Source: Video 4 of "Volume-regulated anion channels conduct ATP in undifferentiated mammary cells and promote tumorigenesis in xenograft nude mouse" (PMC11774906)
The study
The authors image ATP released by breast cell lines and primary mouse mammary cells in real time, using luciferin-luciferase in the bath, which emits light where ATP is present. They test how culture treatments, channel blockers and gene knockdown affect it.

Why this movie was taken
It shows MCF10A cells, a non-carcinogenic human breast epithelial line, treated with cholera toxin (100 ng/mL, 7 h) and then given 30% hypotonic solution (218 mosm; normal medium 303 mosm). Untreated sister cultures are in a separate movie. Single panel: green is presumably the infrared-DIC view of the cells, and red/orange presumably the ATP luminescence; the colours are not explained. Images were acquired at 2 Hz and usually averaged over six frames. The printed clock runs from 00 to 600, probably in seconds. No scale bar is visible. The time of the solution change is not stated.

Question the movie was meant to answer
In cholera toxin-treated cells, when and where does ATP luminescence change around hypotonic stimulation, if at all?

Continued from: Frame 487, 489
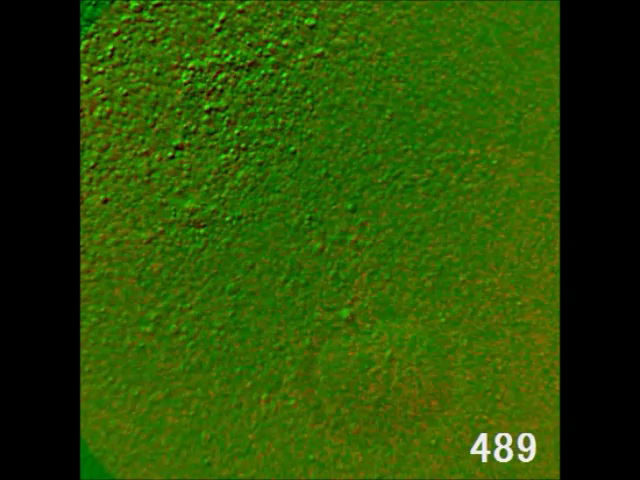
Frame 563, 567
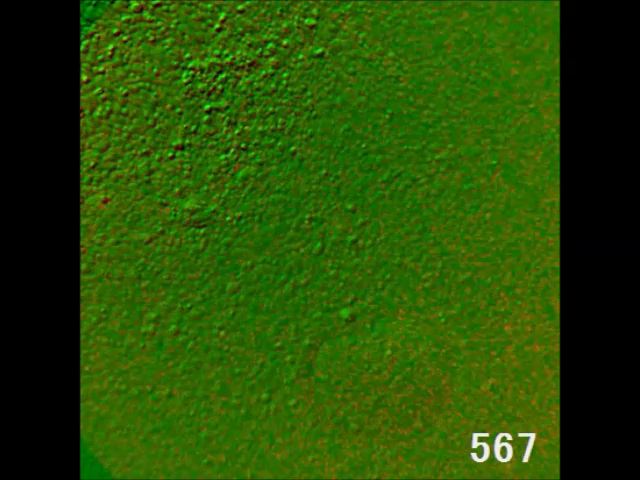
No MCF10A cell starts a new ATP burst through 567. The last local trace around the smoother-area site can no longer be told from its surroundings, as expected once supply stops and dilution and ectonucleotidases remove what is left. The diffuse luminescence, in contrast, falls only slowly and stays several-fold above its level before stimulation, while the corners outside the luminescence field remain dark. ATP is therefore still present across the culture, either as slowly cleared burst ATP or with low, widespread release adding to it. The weak focus at the largest crowded-region source also persists, as a small continuing leak would.

Recruitment has now paused for about 231 s, roughly two and a half times the longest earlier lull, so bursting has probably ended. It was dense between about 66 and 123, then increasingly rare until the last pulse began by 336. Cells may have closed their main release routes as volume recovered, or the few responsive ones may have spent their releasable ATP; the lack of bursts fits both. Cell relief stays essentially unchanged, without obvious gross lysis, though single small ruptures remain possible. In this group's earlier account, cholera toxin shifts hypotonic ATP release in breast cell lines from a diffuse to a sharp, intermittent pattern (PMC8401269), which the bursts resemble; this movie alone cannot show the toxin's contribution.

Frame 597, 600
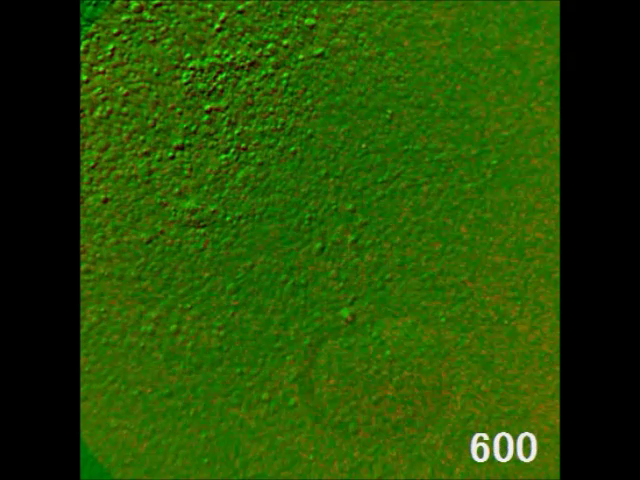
No new ATP burst occurs to the end of the movie. No MCF10A cell switches on between 567 and 600, and recruitment has now paused for about 264 s, which supports the earlier reading that bursting ended with the pulse that began by 336. The state at 600 is still not the resting state at 00. Diffuse luminescence across the culture remains several-fold higher and is falling only slowly, so residual ATP, or weak release balanced against breakdown, is still present. Its greater strength in part of the smoother area may partly reflect uneven detection, because the faint resting glow was also slightly stronger on that side. The weak focus at the largest crowded-region source is still detectable, more than eight minutes after that site fired, so a small leak probably outlasts the bursts.

Cell relief is unchanged, with no obvious gross lysis, so most cells apparently stay in place after the response. The end of bursting still cannot separate closure of release routes from spent ATP stores; a second hypotonic challenge would help, because refilled or re-sensitised cells should fire again.

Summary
MCF10A cells keep ATP inside. In other epithelia, hypotonic swelling opens ATP-permeable channels or drives vesicle exocytosis, and the escaped ATP can signal through P2 receptors. Here, bath luciferase marks ATP outside the cells. The culture shows no local release through 63. The first site fires by 66, about 6 s after a dark shadow that probably marks solution arrival, and by 72 three sources have plumes swept by flow. Recruitment is densest from 66 to 123, when about 20 scattered sites switch on, many within about 3 s, mostly release for seconds to tens of seconds, and leave spreading ATP. Only four clear new sites follow, at 156, 210, 303 and 336, and one site from 120 fires again at 153. A few foci outlast the bursts: one weak spot lasts from 111 to beyond 165, and the largest site keeps a faint focus to 600. Diffuse luminescence also spreads over the whole field, peaks while bursts are frequent, and at 600 is still several-fold above rest. Most cells never become distinct sources. Their relief persists without gross lysis, so regulated release is plausible, although rupture of single cells cannot be excluded.

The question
The movie shows clearly when and where luminescence changes: no local foci to 63, onset at 66, widespread but discrete sources at 99–123 (frame 105 is representative), mostly pooled haze at 147, then isolated pulses at 156, 213, 306 and 336–357 over a lasting diffuse glow. Sources arise in both crowded and smoother areas and at the margins. The link to hypotonic stimulation is inferred from the shadow at 60, the thinning speckle and the plumes, because the time of the solution change is not stated. The preceding supplementary movie, probably the untreated sister culture though it is not labelled, shows a smooth diffuse rise from about 80 to a peak near 315 and no bursts. That contrast matches this group's earlier account, in which cholera toxin turns diffuse, VRAC-dependent ATP release in breast cell lines into a sharp, intermittent pattern (PMC8401269). One movie of each cannot establish the toxin's effect, and the release route and the part played by flow still need blocker and isotonic-exchange controls.

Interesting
First, few cells burst, without a travelling front, and neighbours bathed in ATP usually stay silent. Cells may differ in swelling threshold or cAMP priming. I am fairly confident of the pattern, less so of the cause. Combined volume, cAMP and ATP imaging, with P2 blockers or apyrase, would test it.

Second, the bursts could be regulated or lytic. In serum-starved A549 cells, similar hypotonic bursts coincide with dye entry and discharge of a whole cell's ATP, and its authors note that bursts in mouse mammary cells look alike (PMC8307140). Against rupture here, one site fires twice within about a cell's width, and relief persists at the sources; the lasting weak focus at the largest site could be either a leaky injured cell or slow secretion. Confidence is low. A membrane-impermeant dye, vesicle imaging and VRAC or hemichannel knockdown would separate these.

Third, diffuse luminescence stays far above its resting level to 600, while the corners outside the luminescence field stay dark, so the light is real. Display scaling prevents turning this into an ATP ratio. It could be slowly cleared burst ATP, remaining diffuse release of the kind seen in the probable untreated culture, or luciferase becoming more active in diluted salt. A VRAC blocker, apyrase and cell-free ATP calibration in both solutions would distinguish them.

